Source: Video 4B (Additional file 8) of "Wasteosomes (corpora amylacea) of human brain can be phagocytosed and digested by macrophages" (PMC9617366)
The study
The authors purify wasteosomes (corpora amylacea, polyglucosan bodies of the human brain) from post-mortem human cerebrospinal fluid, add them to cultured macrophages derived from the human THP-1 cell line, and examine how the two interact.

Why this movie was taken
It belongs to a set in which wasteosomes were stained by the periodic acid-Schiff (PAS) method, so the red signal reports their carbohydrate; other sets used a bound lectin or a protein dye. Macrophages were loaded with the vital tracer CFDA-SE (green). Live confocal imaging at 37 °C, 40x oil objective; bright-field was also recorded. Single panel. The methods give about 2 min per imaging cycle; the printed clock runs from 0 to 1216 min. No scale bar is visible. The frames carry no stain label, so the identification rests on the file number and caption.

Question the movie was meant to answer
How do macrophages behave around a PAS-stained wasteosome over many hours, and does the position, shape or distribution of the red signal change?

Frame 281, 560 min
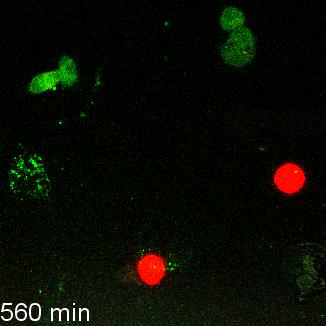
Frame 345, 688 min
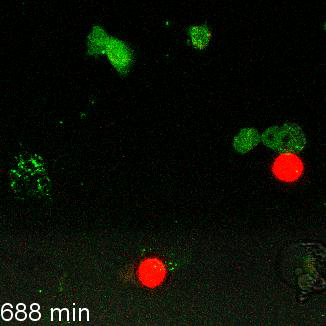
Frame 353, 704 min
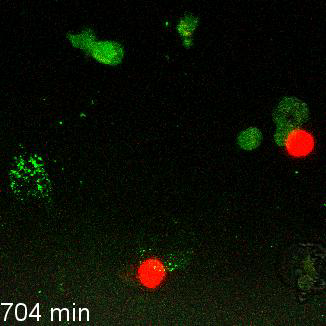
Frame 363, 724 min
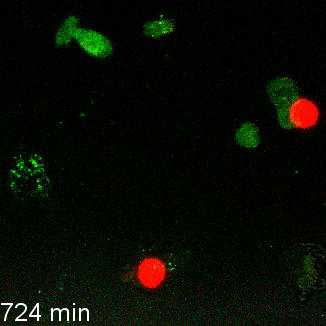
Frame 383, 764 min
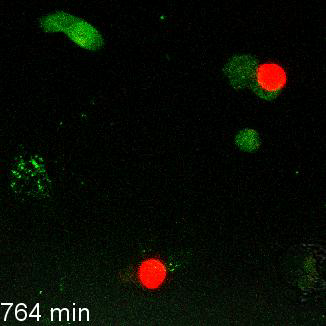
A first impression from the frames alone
Possible cargo exchange: the macrophage drops a rounded companion as it grips the wasteosome. Seen: the smaller cell stays on the trailing side of the larger macrophage from about 552 to 660 min, and the two separate at about 684-688 min, as the larger cell first meets the wasteosome. From then to 1216 min the released cell stays rounded and barely creeps, although it had covered nearly three wasteosome diameters in the group. Inference: it may never have crawled itself. It could have been towed as a passenger, perhaps a dying cell held for efferocytosis or a daughter cell, and released when adhesion was engaged elsewhere. Alternatives are two independently motile cells, one of which stopped, or a late cytokinetic link that broke.

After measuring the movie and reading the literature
Trailing round cell starts detaching before target contact
In one recorded pair, a small round cell rides behind a crawling macrophage for over two hours and is left behind, but its attachment began to shrink before the macrophage moved its target, so touching the target probably did not start the release.

What cannot be tested comes first: this is one pair in one movie, without a viability probe, nuclear dye or usable bright-field, so cause and mechanism are inferred.

A large macrophage enters from the top of the field with a smaller, brighter, round cell stuck to its rear, crosses towards a wasteosome and leaves the small cell behind. The reader wondered whether the passenger was dropped because the macrophage took hold of something new.

The pair is real. For over two hours the small cell stays behind the large cell's heading in every interval measured, and their speeds rise and fall together with no measurable lag. It covers about 131 px, four wasteosome diameters, in company, and only about 17 px in the eight and a half hours after. This suggests towing. Against it, the small cell's path is slightly longer than the macrophage's, it sometimes moves faster, and it swings from behind to beside its partner, so its own crawling is not excluded.

The proposed trigger fits poorly. The shared border falls from 35 px at 656 min to 12 px at 684 min. The wasteosome lies still until then and first jumps at 688 min. The border shrinks at about the same rate before and after. A caution cuts the other way: a similar narrowing at 568-576 min healed, so the loss goes beyond its earlier range only from 680 min, eight minutes before contact. The last thread broke after the grip, as the macrophage sped up, so contact may have helped finish the break even if it did not begin it.

Parting does not require a target. In Video 4A a bright cell draws a long tether from a cluster and breaks free away from any wasteosome, and another pair in this movie touches and separates at 656-672 min. A parting in Video 2A is beside a wasteosome-bearing cluster and is not a clean control. None of five opened movies shows a passenger dropped on target contact, though most frames were sampled.

A late-dying passenger is unlikely, as it stays whole and keeps its dye at least as well as one motile neighbour. A division link is unlikely, as the border width rises and falls.

The source paper pictures the parting in Fig. 4B without marking it, and its arrows point at the joined pair. Temporary sticking of crawling cells for hours is known, as are reversible passengers on a leukocyte's rear. What remains is a practical note: the arrowed "macrophage" in Fig. 4B is most likely two cells, and only one goes on to take the wasteosome.

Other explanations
1. Release caused or completed by wasteosome contact. For: separation completes 8-12 min after contact; B speeds up then; an earlier border dip healed when no target was touched. Against: border already at 12 px, outside its earlier range, before contact; no change of rate; 0 of 5 other movies show it. Contact by an undyed or out-of-plane thin process before 684 min is not excluded. About 15%.
2. Dying cell held for efferocytosis. For: round, immobile. Against: whole for more than 8 h after release; dye falls 20% against 31% in a motile neighbour, 720-1200 min; no cup seen. No viability or annexin probe, so early apoptosis is untested. About 10%; can overlap with the best explanation.
3. Two independently motile cells, one stopping. For: S path slightly exceeds B's, jerks faster than B. Against: fixed trailing side, zero-lag coupling, little movement alone. About 25%; overlaps with the best explanation.
4. Late cytokinetic link. For: narrow neck at 680-692 min. Against: border swings between 19 and 35 px, and PMA largely stops THP-1 cycling (PMC7347797, abstract). Division would be off-screen; no nuclear dye. About 5%.
5. Drift, focus or segmentation artefact. Pairing and parting are visible by eye. An area dip from 511 to 307 px (576-584 min) probably reflects focus, and also affects border width there.

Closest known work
Nearest opened: PMC3422298: migrating MDCK cells collide, stick and part, mean contact about 200-600 min depending on substrate. Same: temporary adhesion of crawling cells, similar hours. Differs: epithelial, E-cadherin, no target. Left as new: only the setting (a THP-1 pair, one cell round, near a wasteosome).
PMC9617366 (source, opened): same event pictured, not described.
PMC3174955 (opened): bacteria stick reversibly to the rear of crawling neutrophils and are carried. Differs: bacteria, neutrophils.
PMC7347797 (abstract only): PMA arrests THP-1 cycling.
PMC13645013 (abstract only): macrophages with dual targets; joint uptake.
PMC6746390 (abstract only): tethering and transfer between phagocytes; cargo is conidia.

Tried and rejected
Backward watershed tracking worked to about 632 min; earlier frames needed hand-placed seeds. After about frame 435 the automatic track of B jumps to background and is not used. Axis ratio of S while joined is set partly by the watershed cut and is not used. Lag analysis found no lead or lag at 4 min sampling. Drift small. No sign of dye loss from S. Withdrawn from my first version: Video 2A as a parting away from a wasteosome, and a 24-28 min lead stated without the healed earlier dip. Tests that could not be run: viability probe, nuclear dye, bright-field bridge, a set of separation times against contact in many cells. Searches for carried bystander leukocytes found nothing closer.

